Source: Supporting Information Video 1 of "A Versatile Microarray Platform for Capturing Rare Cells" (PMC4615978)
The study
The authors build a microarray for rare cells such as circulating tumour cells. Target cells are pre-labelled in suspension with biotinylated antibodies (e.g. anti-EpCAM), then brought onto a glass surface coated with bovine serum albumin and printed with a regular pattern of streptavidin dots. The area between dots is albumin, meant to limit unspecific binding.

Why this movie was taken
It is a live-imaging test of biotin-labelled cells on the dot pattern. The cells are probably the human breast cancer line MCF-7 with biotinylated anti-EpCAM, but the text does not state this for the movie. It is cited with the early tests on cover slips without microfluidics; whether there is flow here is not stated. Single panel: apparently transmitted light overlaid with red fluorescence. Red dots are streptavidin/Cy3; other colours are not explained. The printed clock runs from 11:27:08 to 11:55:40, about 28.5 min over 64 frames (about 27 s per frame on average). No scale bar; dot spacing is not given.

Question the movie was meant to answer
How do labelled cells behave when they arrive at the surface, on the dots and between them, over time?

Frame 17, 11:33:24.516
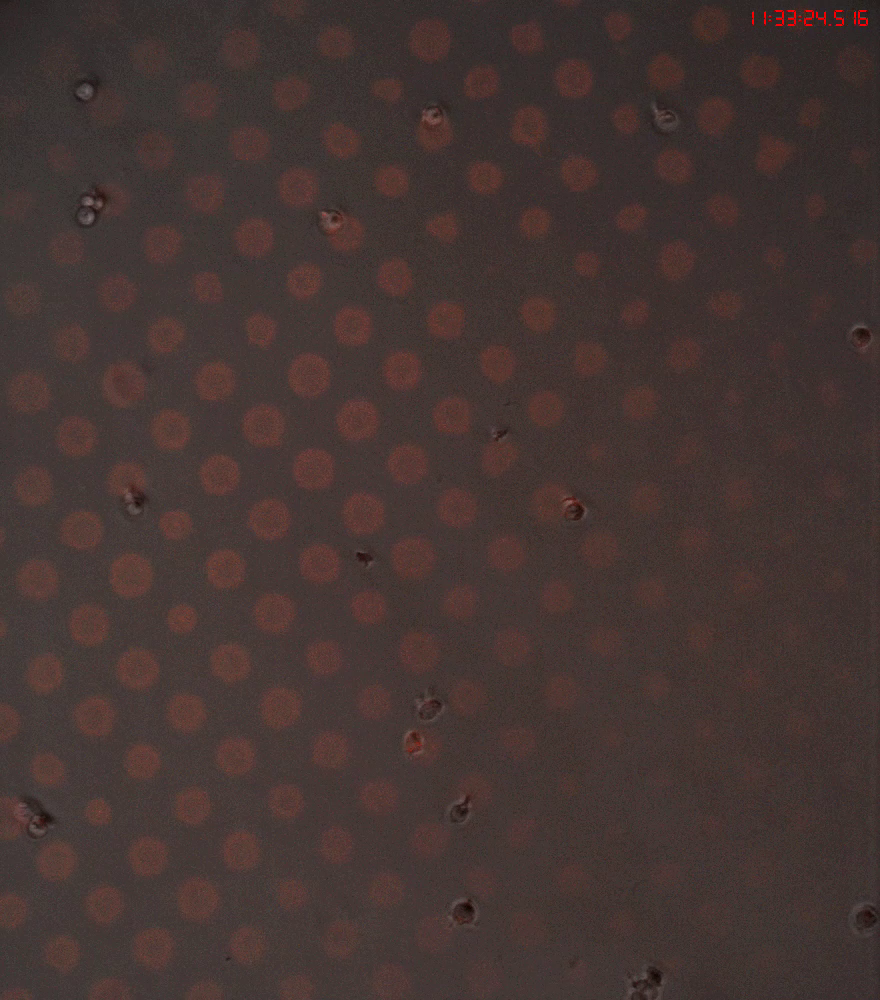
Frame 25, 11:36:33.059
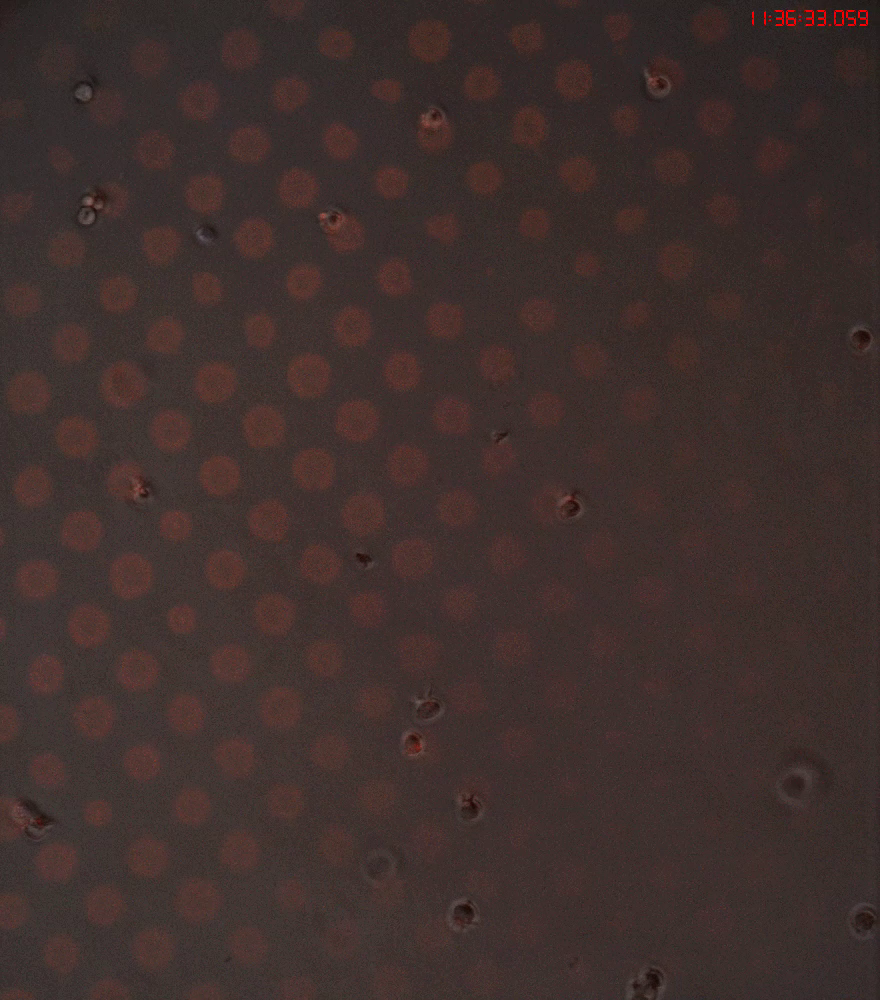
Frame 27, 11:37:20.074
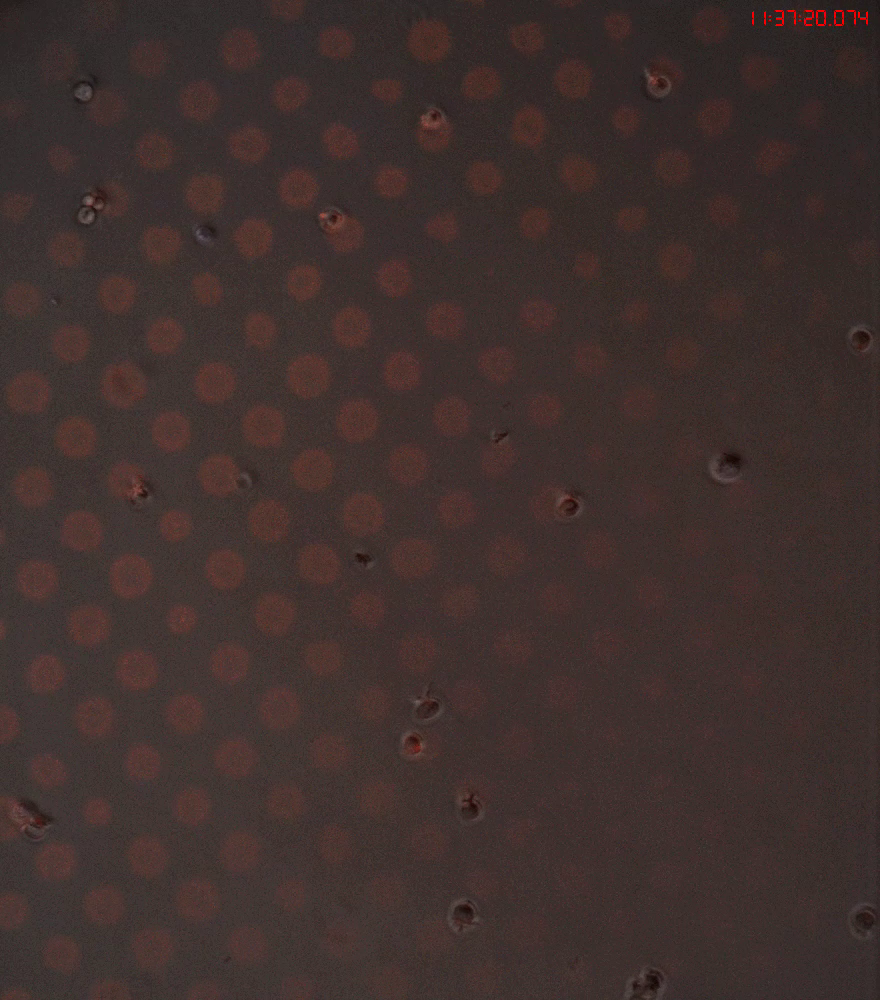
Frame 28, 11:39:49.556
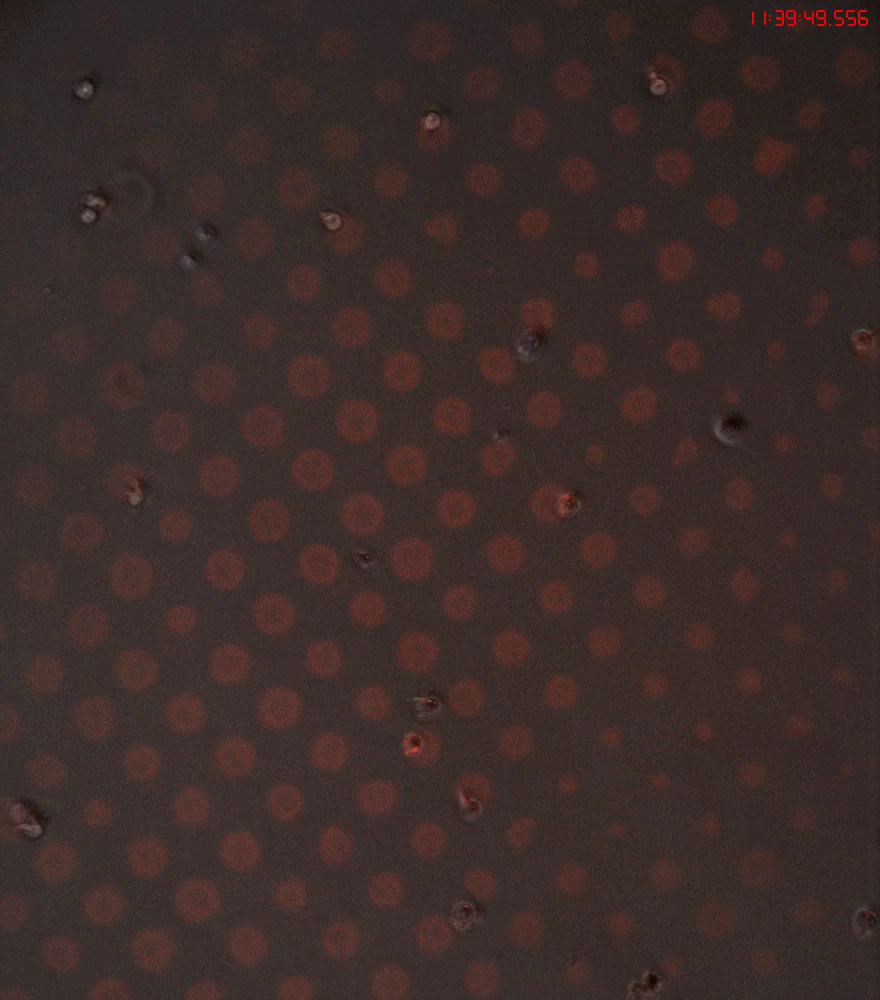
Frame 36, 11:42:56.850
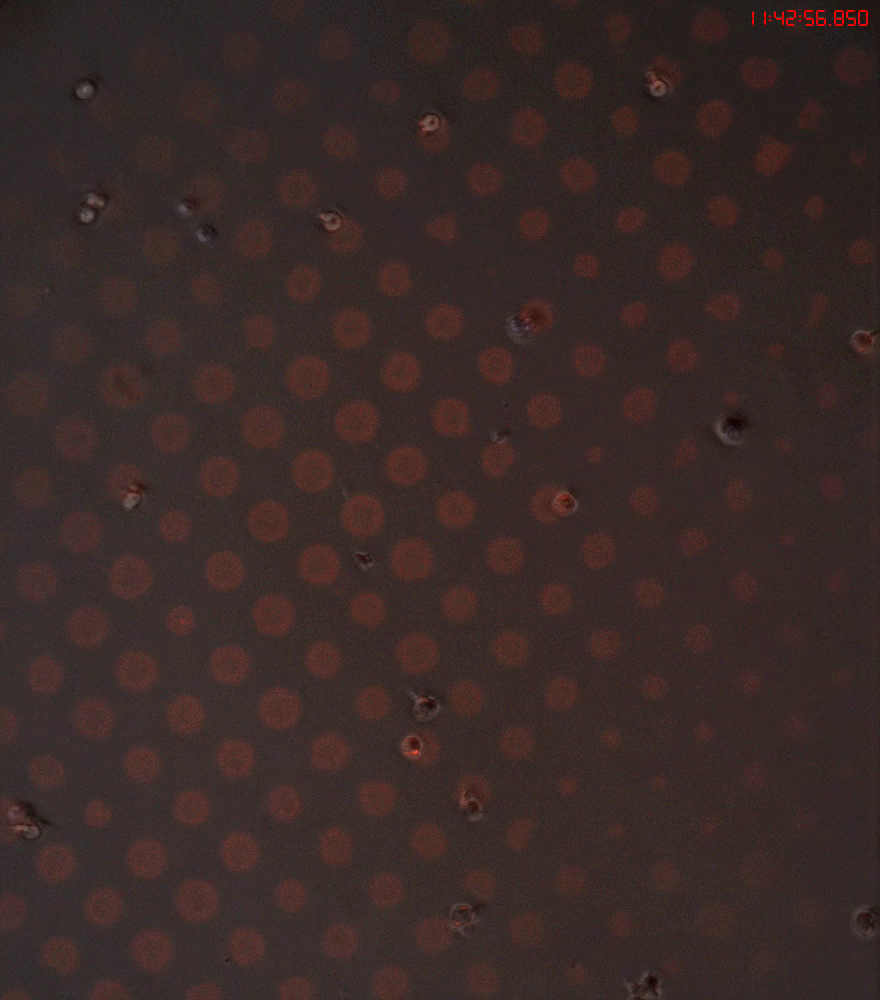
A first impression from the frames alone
The one clearly off-dot cell that gained Cy3-channel signal appears to have overlapped a streptavidin dot, and the cell on it, while landing. Seen: at frame 10 this body is slightly blurred. In projection it overlaps the rim of the dot that already holds the brightest cell and lies directly beside that cell. By frame 11 it has moved about half a dot spacing and sits in focus on albumin, where it stays. From about frame 28 it shows small spots of Cy3-channel signal, while other cells parked on albumin stay largely dark. Inference: it may have touched streptavidin, or membrane already carrying streptavidin, and taken some away before settling. Streptavidin is tetravalent, so loosely held or already transferred molecules could bind biotin on a second cell. The notes treated this cell as evidence against transfer, but its landing path makes it a possible case of transfer. The main weakness is that the body was out of focus at frame 10, so contact is not shown. The signal also becomes obvious only after a focus change.

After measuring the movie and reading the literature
Red cell's brush with a dot proves little
One cell resting between streptavidin dots slowly turns redder after seeming to pass over a dot, but the other four off-dot cells whose landing we could follow also passed over or beside dots and only some turned red, so the pass does not show that the cell took streptavidin from the dot.

The deciding test cannot be run. To show that brushing a streptavidin dot makes a cell red, one needs cells that never brushed one. Of five off-dot cells whose landing could be followed, four overlapped a dot in projection and the fifth came within about a cell radius. There are also no untagged cells, no raw Cy3 frames and no second movie.

The reader's geometry is right. At frame 10 a blurred ring overlaps the rim of the dot holding the brightest cell; at frame 11 the cell is sharp, 27 pixels away and 19 pixels from any dot edge. Its height over the dot is unknown.

The red signal is real but earlier than stated. It exceeds empty albumin at frame 11 (9.5 against a null maximum of 4.4), reaches 16-20 by frames 18-22 while the dots fade, steps up with a refocus at frame 28, and ends at 34-38. At similar dot brightness, frames 11 and 40 differ threefold. Focus explains the step, not the whole rise.

The proposed link is weak. A cell-sized disc overlaps a dot at 62-70% of random positions. Among the four clear overlaps, one cell gained strongly (this one), one weakly (C) and two stayed near background (D, H2); H2 had been centred on a dot just before. Most of this cell's rise came after it settled. Its lasting spot lies at the base of its projections, away from the crossed dot, though cells can rotate.

Some measurements go the other way. The signal is present in the first sharp frame. C, in a dimmer part of the field, is as red as this cell when scaled to nearby dots. Cell A gained as strongly, but lies so near a dot that it may have touched it. So the movie does not disprove transfer; it fails to support it. Since A, B, C and E also show red, this is not the one off-dot cell with signal.

What is seen is a slow red gain in a few cells; its cause is untested. Autofluorescence or damage, loose streptavidin/Cy3, and margin contact after rest remain open.

The nearest opened result is the source paper itself: antibody stays on dots after cells are picked and the dots look undamaged. It reports no Cy3 in off-dot cells, and nine searches found no such transfer. I put landing transfer at about 7% from the dot, and leave nothing as established and new.

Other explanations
Landing transfer in total about 10%; the rest is shared as below (rough judgement, causes may combine).
1) Streptavidin taken from the dot while brushing it (about 7%). For: overlap, frame 11 signal, C in relative terms. Against: base rate, H2 and D dark, slow rise after rest, hot spot on the far side.
2) Taken from the bright neighbour cell (about 3%). For: adjacency at frames 10-11. Against: A gains with no bright neighbour.
3) Autofluorescence, damage or redistribution of signal already present (about 30%). For: trypsinised, blebbing cells; weak signal at first focus in target, A, C. Against: no control.
4) Contact of the margin or projections with nearby dots after rest (about 25%). For: A, B and C rest 14-17 px from a dot edge, D rests 26 px away and is dark; cells bridging dots in Fig. 4a. Against: target rests about 20 px away with no visible tip reaching a dot; H2 at 19 px is dark.
5) Slow capture of loose streptavidin/Cy3 (about 25%). For: gradual rise in target and A; rim-like signal in A and C. Against: H2 and D stay dark, unless they carry little biotin.
6) Mainly focus or display (about 10%). Explains the step at frame 28, not the rise in frames 11-22 or the gain at matched dot brightness. Bleed-through from transmitted light is unlikely, since high-contrast D and H2 are not red.

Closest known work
Nearest opened: PMC4615978 (source). Same dots and labelled cells; after forced removal the antibody stays on the dots, which are described as undamaged. It does not report streptavidin moving to cells. Left as new: nothing established; only an unexplained slow red gain in a few off-dot or dot-margin cells.
PMC7096159 (opened in part): streptavidin/biotin unbinding at 100 to more than 400 pN depending on geometry; AFM, no cells.
PMC8280672 (opened in part): biotinylated cardiac cells on streptavidin glass, with SA-Cy3 used to check the coating and soluble SA-PE to label cells; the passages read do not describe transfer from surface to cell.
PMC5396193, PMC1779780, PMC6333237 (search openings only): biotin transfer, streptavidin fusion uptake, membrane labelling; none on a dot pattern.
Nine searches returned no paper on pick-up from a streptavidin dot.

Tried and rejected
First null discs were contaminated by dim dots; rebuilt. The dot mask in a check included the cells' own red; replaced by pre-landing masks. My earlier statement that C breaks the link was too strong: on the local-dot scale it resembles the target. My earlier use of A as a non-touching cell was also too strong. The frame 11-13 hot-spot position in a check is contaminated by the bright cell's dot. Dot normalisation is not used alone, because defocus dims dots more than cells (frames 11-27). H1, K and I rest on or against dots, F landed in frames not followed, and B and E lie at the field edge, so all are left out of the landing count. Depletion of the touched dot was not measured, as the bright cell covers it.

